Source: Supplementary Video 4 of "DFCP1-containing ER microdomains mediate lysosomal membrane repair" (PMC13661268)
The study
The authors damage lysosome membranes in cultured human cells, mostly with the compound LLOMe, film the response live, and test whether the lipid PI3P and endoplasmic reticulum (ER) proteins play a part in it.

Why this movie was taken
It is a close-up of a single tracked lysosome in a U2OS cell given 250 µM LLOMe, which damages lysosome membranes. Four stacked panels show the same field: merge, GFP-ER-FYVE, VAPB-mCh and LysoTracker. Green is GFP-ER-FYVE-WDFY1, an ER-targeted probe for PI3P, stably expressed. Magenta is mCherry-VAPB, an ER marker. Blue is LysoTracker Deep Red, loaded at 75 nM for 30 min beforehand; it labels lysosomes, and its fluorescence is used to monitor membrane damage. The printed clock runs from 0 to 1800 s, with images about 10 s apart. The exact moment of LLOMe addition is not marked in the frames seen. Scale bar 500 nm.

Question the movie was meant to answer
Do the PI3P probe, the ER marker and the LysoTracker signal change at a single lysosome after LLOMe, and if so, when relative to one another?

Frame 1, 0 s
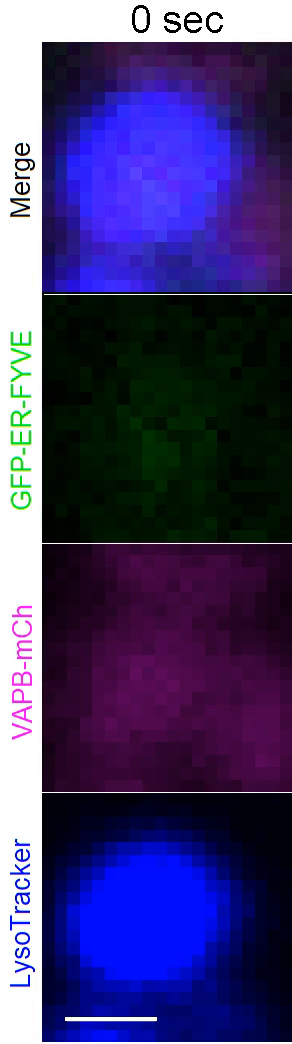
The lysosome here still holds its acid, so its membrane is probably intact: LysoTracker, a weak base trapped by low pH, fills a rounded body roughly 0.8 µm across. The dye signal looks saturated at the centre, so a small early proton leak could go unseen. Part of a neighbouring lysosome lies just below.

Normally the V-ATPase pumps protons into the lumen, and the limiting membrane keeps them and the hydrolases in. LLOMe turns this chemistry against the organelle: in other work, cathepsin C inside lysosomes converts it into membrane-disrupting polymers. Cells can answer with ESCRTs and with ER contacts that deliver lipids, where VAPB tethers the ER by binding FFAT-motif proteins on the partner side.

VAPB is present as diffuse ER around and over the lysosome, without a rim that follows its edge. At this resolution, that overlap could be ER passing above or below rather than a true contact. The ER-anchored FYVE probe, which binds PI3P, is barely above background, so little PI3P is within its reach here, either in the ER or on a closely apposed membrane.

The experiment asks whether PI3P probe and ER gather at this lysosome, and whether they do so before, during or after its acidity changes.

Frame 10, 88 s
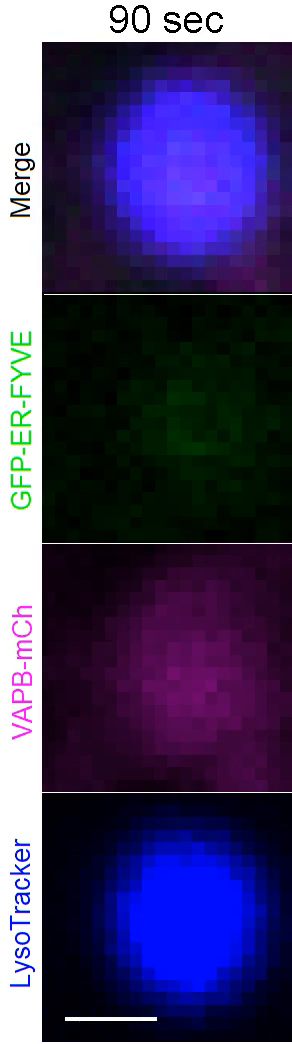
The lysosome keeps its acid through the first 90 s: LysoTracker stays at display saturation, so there is no sign yet of a large proton leak, though a small one would still be hidden. If LLOMe is already present, the polymers may not yet have formed in damaging amounts.

The organelle jiggles by a few hundred nanometres, probably through brief motor pulls and cytoplasmic jostling. Its neighbour presses close at 20 to 40 s and is gone from view by 80 s, with no clear sign of fusion.

The faint VAPB patch shifts with the lysosome each time, which weakens my earlier idea of ER merely passing above or below and fits ER already tethered to it, as is common for resting lysosomes. However, both VAPB and the even fainter FYVE signal fill the body rather than outline it, so spill-over from the bright dye or lumenal autofluorescence could contribute. VAPB looks slightly stronger than at 0 s, but no more than at 30 s, and the PI3P probe has not risen, so I see no recruitment yet.

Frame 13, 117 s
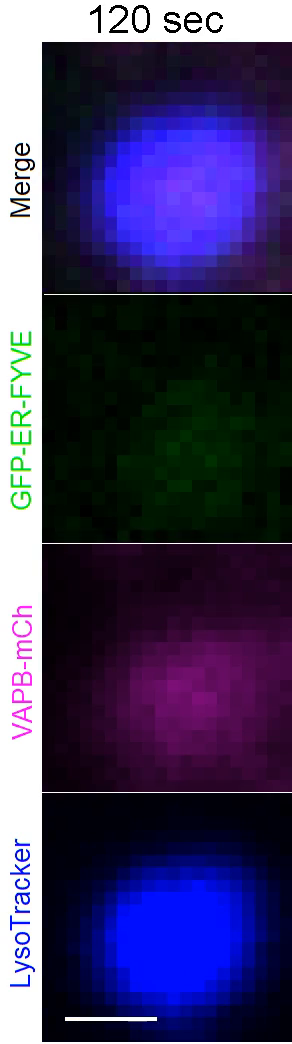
The lysosome still keeps its acid at 120 s. LysoTracker stays saturated, and although the brightest area goes from slightly elongated to rounder from 110 s on, a small turn, tilt or focus change would explain that as well as slight dye loss. If LLOMe is already inside, its polymers have not yet opened a leak large enough to show.

The organelle drifts about 100 nm, and VAPB goes with it as before, so the associated ER is probably still tethered. VAPB is no brighter than at 100 s and forms no rim, so I see no added ER.

The PI3P probe also stays near background. At 110 s its faint haze sits a couple of hundred nanometres to one side of the acidic body, then overlaps it again at 120 s. The lysosome may have moved between exposures of the different channels, so I would not read this single excursion as PI3P forming at a nearby site.

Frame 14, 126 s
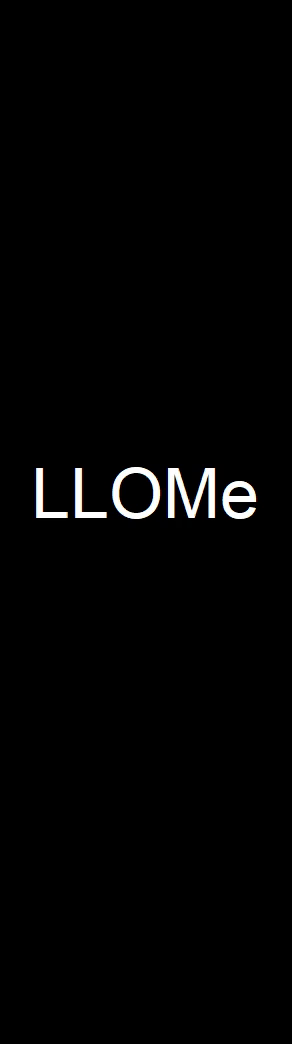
The cell now meets LLOMe: a title card replaces the image just after 120 s, most likely marking the addition, so the lysosome itself cannot be seen here. This corrects my earlier suggestion that the drug might already be inside. The first 120 s are best read as the resting state, so they say nothing about a lag or resistance to damage.

At rest, then, this lysosome was acidic and mobile, with faint VAPB moving along with it and almost no PI3P probe signal. The jiggling and the brief offset at 110 s show how much change occurs without damage. In the whole-cell view of this same recording, the dye in other lysosomes already fades before the drug, by very roughly 15% per 100 s, so a slow later fade need not mean a leak.

From other work, LLOMe must reach the lumen and be processed by cathepsin C before membranes fail, and LysoTracker can then vanish within a minute (PMC7224388). Because LysoTracker began saturated, its visible fall may trail the first proton leak, which matters when timing it against PI3P or ER recruitment.

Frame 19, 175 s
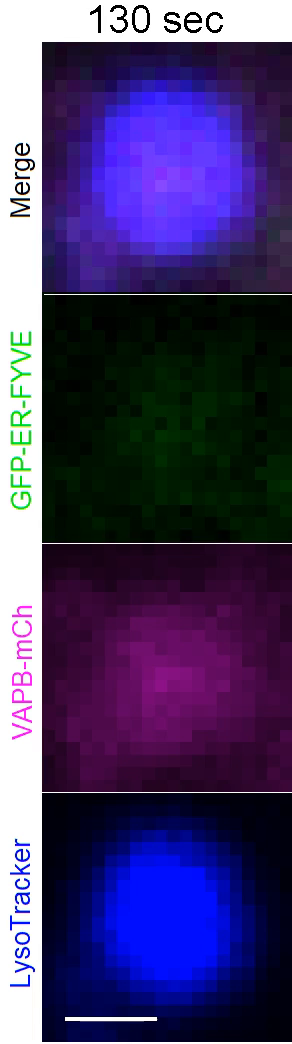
The lysosome has not yet visibly responded. It remains acidic in the first image after the LLOMe card, with LysoTracker still saturating its centre and a rounded outline much as before, so its membrane still holds a substantial proton gradient. The printed clock reads 130 s, so if it ran on through the addition, the cell has had the drug for 10 s at most. That is probably too short for LLOMe to enter the lumen and for cathepsin C to build enough polymer to open a large leak, though saturation could still hide a small one.

VAPB still lies as a diffuse haze over the lysosome, brightest near its middle and without a rim, which fits resting ER association rather than new recruitment. The FYVE probe stays in the noise, giving no sign of PI3P within the ER's reach. This image therefore serves as a starting point just after addition: adding the drug did not itself visibly disturb any of the three signals.

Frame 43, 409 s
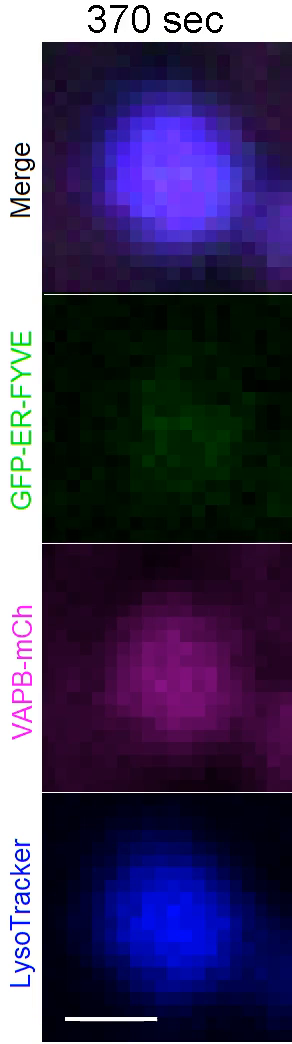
The lysosome begins to collect ER while its dye store slowly shrinks. Measured above its surroundings, VAPB averages about a third more at 130 to 270 s than at rest, then about 70% more from 280 to 350 s, some 2.5 to 4 min after LLOMe. The rise is sustained over these images, so early ER recruitment is likely, although VAPB was already drifting up slightly before the drug.

LysoTracker still saturates the centre through 350 s, but the saturated core shrinks gradually to about half its 120 s size. A slow proton leak after cathepsin C conversion would fit. So would ordinary dye bleaching, because lysosomes in this cell fade at a similar pace before the drug. At 360 and 370 s the core nearly disappears, yet VAPB falls in the same two images and FYVE slightly, so the lysosome most likely left the focal plane rather than suddenly losing acid.

The FYVE probe is also slightly up, by about 40% at 280 to 350 s, but it lies close to noise. PI3P may be starting to rise within the ER's reach, or the probe may simply come with the added ER. Nothing here shows one before the other.

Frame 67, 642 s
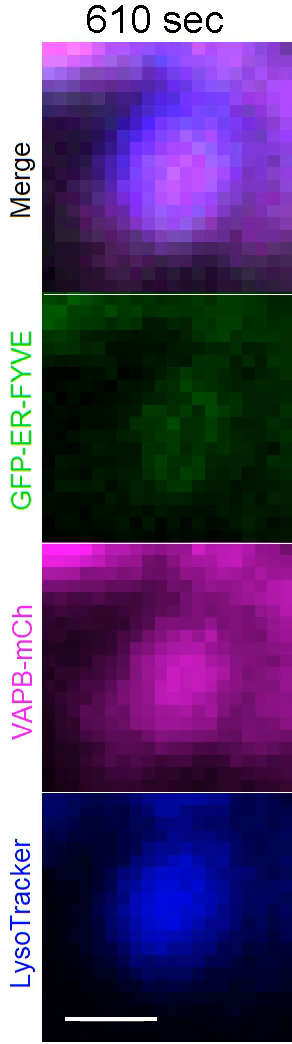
The lysosome fades slowly in LysoTracker while it holds more ER than at rest. The dye is back at saturation in the core at 380 s, so the 370 s dip was a focus change. From there it declines smoothly to just below saturation by 510 s, with no abrupt loss that would mark a sudden breach. It looks lower at 520 to 560 s, partly recovers at 570 to 580 s and again at 600 s, and falls sharply at 590 s only together with VAPB and FYVE. These swings are better explained by movement and focus than by leaking and re-acidifying. Bleaching could account for much of the slow trend.

VAPB is about 1.9 times its resting level from 380 to 510 s, before any crowding, which supports ER recruitment while the dye falls and argues against spill-over. From 520 s VAPB-rich neighbours that also hold LysoTracker, probably other lysosomes, crowd in without clear fusion. Some of the later VAPB belongs to them, and the crowding makes it uncertain which body is followed.

The PI3P probe is up by a similar proportion, about 1.6 times rest, with a hint of an oval outline at 610 s. That could be PI3P on the limiting membrane, reached by apposed ER, but one noisy image cannot establish it.

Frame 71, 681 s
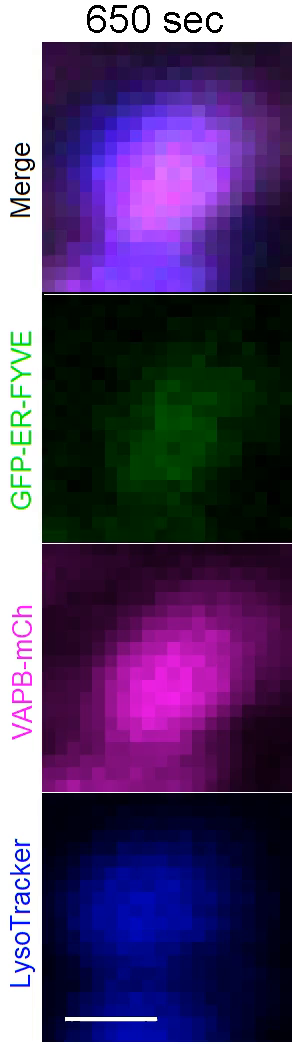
The body followed here carries more ER and more PI3P probe than at 610 s, but it may no longer be the same lysosome. In the whole-cell view, two lysosomes and a VAPB-richer third form a tight cluster at 620 s. At 630 s the close-up sits about 1 µm away on the upper member, with a bluer, VAPB-poorer body beside it. The two may have swapped places within 10 s, or the tracking may have passed to the neighbour. VAPB's step from 620 to 650 s is therefore not secure evidence of recruitment onto one lysosome. The disappearing surroundings do rule out local crowding as the source of the remaining signal.

LysoTracker is lower than at 610 s, uneven from image to image, and forms a dim, diffuse body at 650 s. VAPB rises in the opposite direction, so defocus and dye spill-over do not explain it, although bleaching may explain the dye loss. At 650 s VAPB sits to one side of the dye, perhaps from one-sided ER contact, but movement between channel exposures could do the same.

The FYVE probe steps up at 630 s too, to about twice its resting level, and VAPB is about 2.5 times. The two have grown in near proportion, so PI3P within the ER's reach does not clearly lag ER. The oval outline does not persist, and a PI3P rim is unsupported.

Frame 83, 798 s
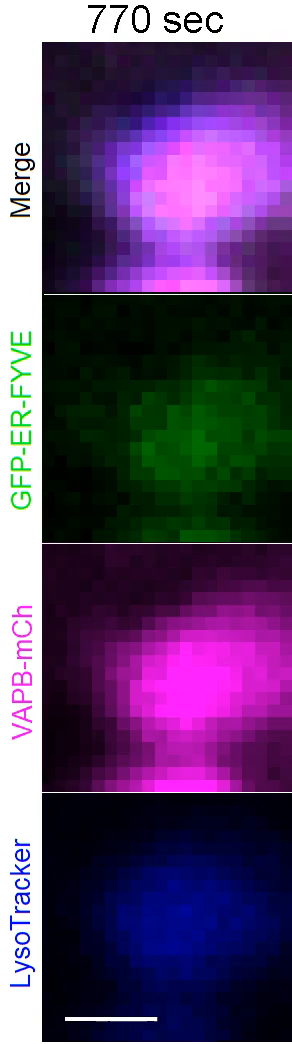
The ER keeps building up on this lysosome, and the PI3P probe rises with it. VAPB climbs unevenly, stronger at 710 to 730 s, lower at 750 s, then saturating its centre at 770 s, about 3 times rest. The FYVE probe marks the lysosome more consistently, in a body-wide patch also about 3 times its resting level. This matching growth fits PI3P and ER accumulating together, but because the probe is ER-anchored, extra ER alone could bring it along.

LysoTracker slips only slightly from 650 s to a dim, diffuse body. A continuing leak would fit, but so would bleaching, and nothing in this interval separates them.

At 700 s the FYVE patch alone lies some 200 to 300 nm away from VAPB and the dye, and all three overlap again at 710 s. The lysosome was probably moving between exposures, which also makes the offset at 650 s more likely to be movement than one-sided contact.

A neighbouring body entering from 720 to 730 s has strong VAPB, some FYVE signal and very little LysoTracker. In the whole-cell view it belongs to a group of bodies that held LysoTracker earlier, so it is probably a lysosome sharing the response.

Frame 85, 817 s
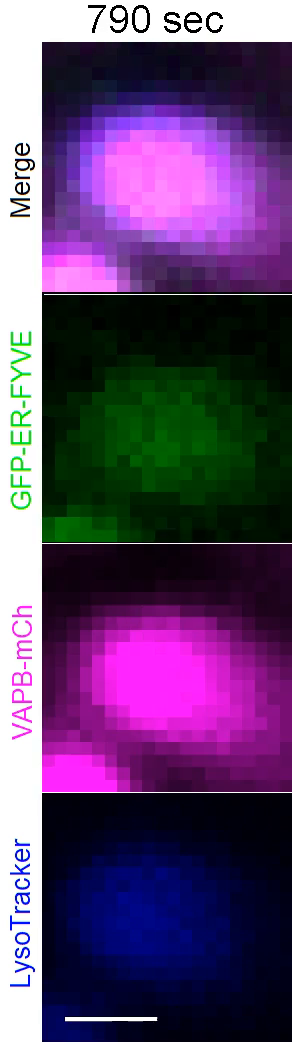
The lysosome is gathering still more ER while little dye remains. VAPB changes little to 780 s, then at 790 s its saturated zone spreads across most of the body, while LysoTracker stays close to its 770 s level. Sharper focus would be expected to brighten the dye too, so added ER is the better reading, though one image cannot settle it. Twenty seconds of nearly level dye are too short to say whether the membrane is leaking, resealed or balanced by pumping.

The FYVE probe covers the body a little more evenly and is slightly brighter. Relative to rest it has grown about threefold, as VAPB had before it saturated, so PI3P probe and ER have risen together rather than ER alone. PI3P may be accumulating within the ER's reach, or the probe may simply arrive with the extra ER.

The neighbour, which seemed joined to the lysosome by a VAPB-bright bridge, is more clearly separate by 790 s, which argues against fusion. It too has saturated VAPB with clear FYVE signal and little LysoTracker, so the response is probably shared by both lysosomes.

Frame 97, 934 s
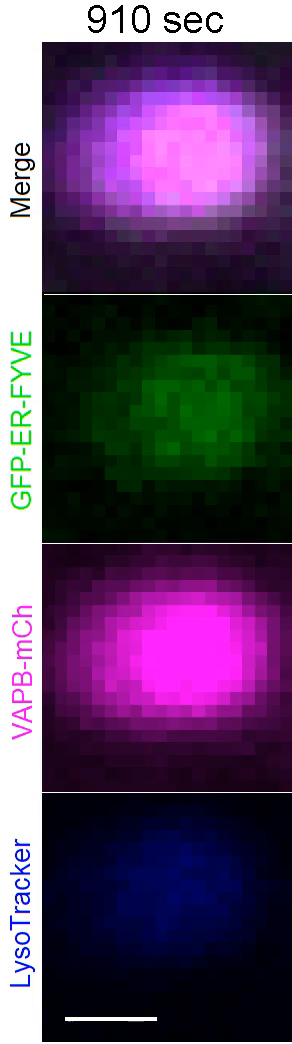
The ER now stays massed on this lysosome while its remaining dye slowly fades. VAPB saturates the body in every image from 790 to 910 s, so the jump at 790 s was lasting recruitment rather than a single-image fluctuation; saturation now hides any further gain. LysoTracker drops by about a third, gradually. That fits a lysosome that has not re-acidified, but bleaching alone could produce so even a decline.

The FYVE probe is modestly brighter and more concentrated over the VAPB-rich core than at 790 s. Because it is ER-anchored and VAPB is saturated, I cannot tell whether PI3P is rising or the probe is arriving with more ER.

A body touching the lysosome from below at 870 to 890 s has slightly more LysoTracker but less VAPB, which would fit lysosomes responding to different degrees. The lysosome looks stretched at 890 s and compact and alone at 910 s. The whole-cell view follows both bodies apart through 900 s, so this was a passing contact without fusion.

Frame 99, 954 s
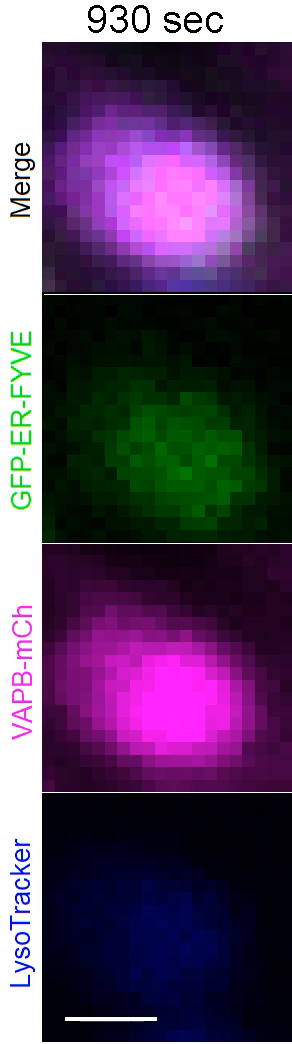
The responding lysosome keeps its ER coat while moving, and its remaining dye is now close to the limit of what this display can show. Between 910 and 930 s it travels roughly 0.4 µm through the cell in two similar steps, and the VAPB-saturated core and FYVE signal travel with it. That fits ER held by tethers rather than ER that happens to lie nearby. LysoTracker is slightly dimmer and shows no re-acidification, but bleaching or a focus change could account for so small a drop.

The FYVE probe stays at about its 910 s level, so I see no new PI3P gain, and the slightly smaller VAPB core at 930 s is within flicker. A weaker VAPB shoulder persists on one side, with little FYVE signal; it could be ER leading away from the contact or a dim neighbour. Faint LysoTracker just below at 930 s is probably another lysosome approaching.

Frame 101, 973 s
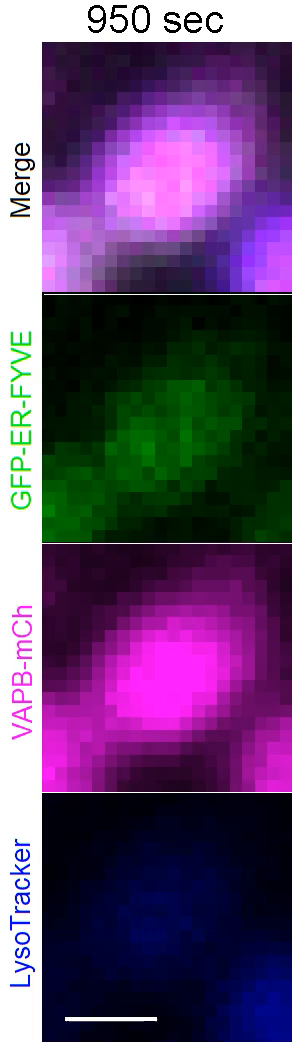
The damaged lysosome holds steady, still wrapped in ER and almost without acid. VAPB keeps its core saturated while the body goes from compact at 940 s to elongated along a new axis at 950 s, probably by turning or tilting. LysoTracker stays barely visible, with no sign of re-acidification, and the FYVE probe remains within its recent flicker. The VAPB shoulder seen at 930 s is gone by 940 s, so it was transient ER or a passing neighbour, not a lasting part of the contact.

Two neighbours offer a useful comparison at 950 s. One, probably the body approaching from below at 930 to 940 s, has clearly more LysoTracker, substantial VAPB and only weak FYVE signal. The other has strong VAPB and FYVE signal but almost no LysoTracker. If both are lysosomes, they are damaged to different degrees, and PI3P probe gain may go with greater acid loss rather than with ER alone. Both are cut off by the field edge, so this is only suggestive.

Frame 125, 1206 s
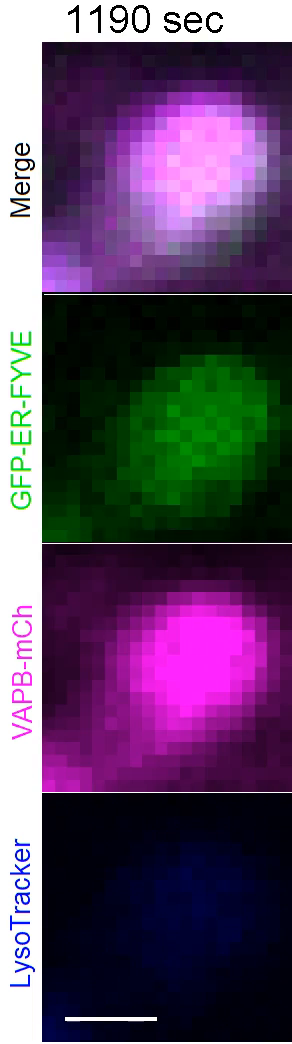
The PI3P probe keeps gaining on this lysosome after most of its dye has gone. FYVE signal rises gradually from 950 s and forms its brightest, most complete body-wide patch at 1150 to 1190 s, about a third above 950 s. VAPB and FYVE both dip at 1120 to 1130 s while neighbours crowd in, so that dip is probably focus or movement rather than PI3P loss. VAPB's saturated core does not grow in step: it is broadest at 990 s and smaller by 1190 s, and the unsaturated edge of the VAPB signal is no brighter either. This makes PI3P build-up within the ER's reach more likely than probe merely carried in with extra ER, although VAPB saturation could still hide added ER at the centre.

LysoTracker sinks to a barely detectable haze with no rebound, so there is no sign of re-acidification. The membrane may still leak, but a resealed lysosome that has not restored its proton gradient would look the same, and bleaching probably contributes.

The more acidic, VAPB-rich neighbour touches the lysosome at 990 s and has separated by 1030 s without brightening its LysoTracker, which argues against fusion. FYVE extends slightly beyond VAPB on one side from 1110 s, but a small offset in that direction was already usual earlier, so channel misalignment is the likelier explanation than a distinct PI3P-rich contact.

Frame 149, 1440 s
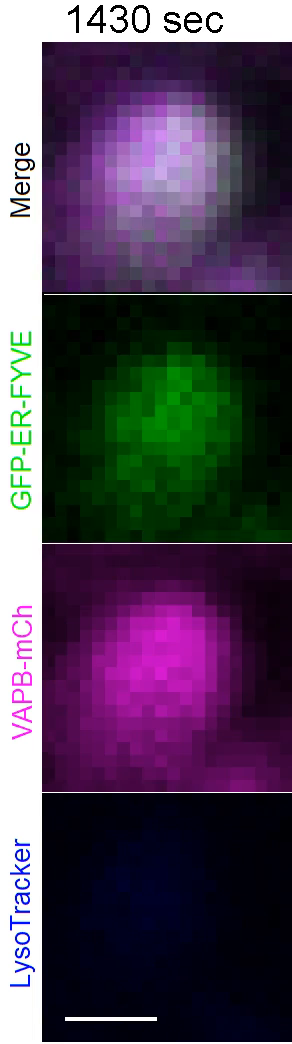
VAPB is now thinning on this lysosome while the PI3P probe stays. VAPB's saturated core shrinks by 1270 s, partly recovers at 1350 s, and is gone at 1400 to 1430 s, four consecutive low images. FYVE signal instead holds near its 1190 s level, slightly higher at 1350 to 1390 s. Simple defocus should dim both, so the ratio of PI3P probe to VAPB has risen. This further weakens the idea that the probe merely arrives with extra ER, and fits PI3P within reach holding it there.

Because the probe is itself ER-anchored, ER probably remains in contact; VAPB may be leaving or some ER retracting. General mCherry bleaching is an unlikely cause, since VAPB in the ER network of the same cell keeps nearly the same brightness over this period.

LysoTracker fades to almost nothing, so acidity has not visibly recovered. Falling VAPB therefore cannot be read as completed repair: the membrane may still leak, or may have resealed without rebuilding its proton gradient.

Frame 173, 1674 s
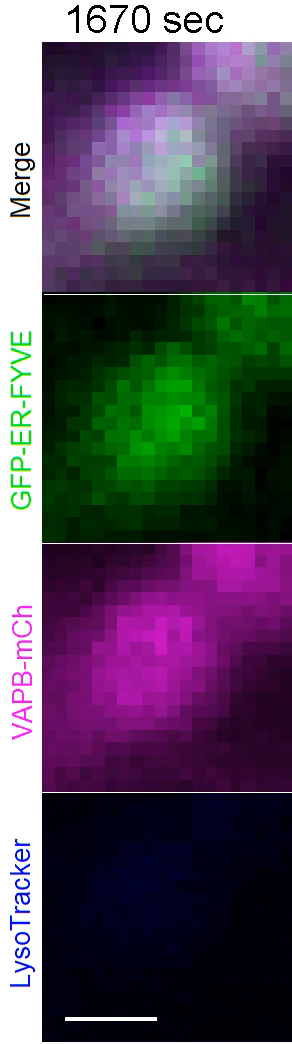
The lysosome keeps its PI3P probe while VAPB goes on thinning. VAPB rebounds at 1470 to 1510 s, just reaching saturation, so part of the 1430 s low was focus. The rebound stays below the 1350 to 1370 s peak, however, and successive peaks fall further, through 1590 s to 1670 s, while FYVE signal at 1670 s is at least as strong as at 1510 s. The probe-to-VAPB ratio has therefore risen again, fitting PI3P within reach holding the ER-anchored probe as VAPB leaves. The ER network elsewhere in this cell keeps its VAPB brightness, so general mCherry bleaching is unlikely to explain the fall.

At 1550 s and around 1600 to 1630 s both signals dip and recover together, so these dips are better explained by the lysosome moving out of the focal plane than by ER detaching and returning. Neighbours with VAPB and FYVE signal but almost no LysoTracker come close repeatedly, without clear fusion; they probably belong to the same group of responding lysosomes. Their crowding blurs the signals around 1550 s, but the body itself can be followed through it in the whole-cell view.

LysoTracker stays near background. The lysosome has not visibly re-acidified, so these frames do not show functional recovery.

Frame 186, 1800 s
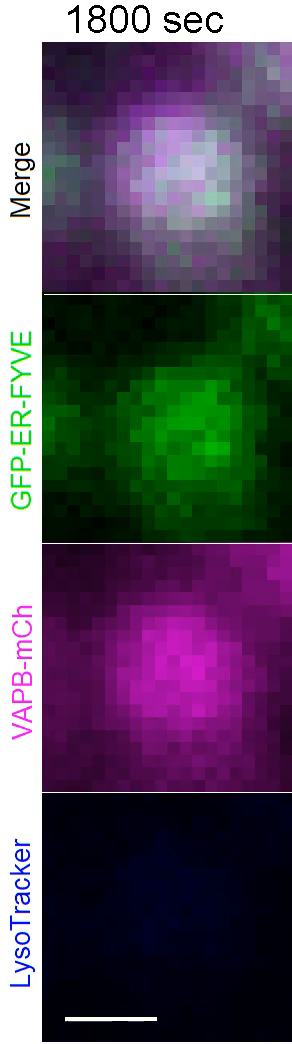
The lysosome ends the movie still holding ER and PI3P probe, with no visible return of acidity. VAPB peaks at 1690 s, dips through 1760 s and partly recovers by 1800 s to about its 1670 s level. It has levelled off at roughly 60% of the level at which it saturated, still about twice its resting level. FYVE signal reaches its highest level at 1690 to 1720 s and then eases only slightly, so the probe-to-VAPB ratio is at its greatest in this interval, fitting PI3P that persists within the ER's reach as VAPB thins. A VAPB- and FYVE-positive neighbour presses close at 1710 to 1730 s and is apart by 1760 s, without evident fusion.

LysoTracker remains near background. Because the dye was preloaded, a resealed, re-acidified lysosome might stay dim if little dye remained outside, so repair cannot be judged here.

Overall, VAPB and the PI3P probe rise together from about 280 s and reach about three times rest by 770 to 860 s. After that VAPB is saturated and then falls from about 1260 s, while the probe keeps rising. LysoTracker fades throughout without a sharp break. The early rise does not show ER arriving before or independently of PI3P, and the slow dye fade does not by itself date a membrane breach.

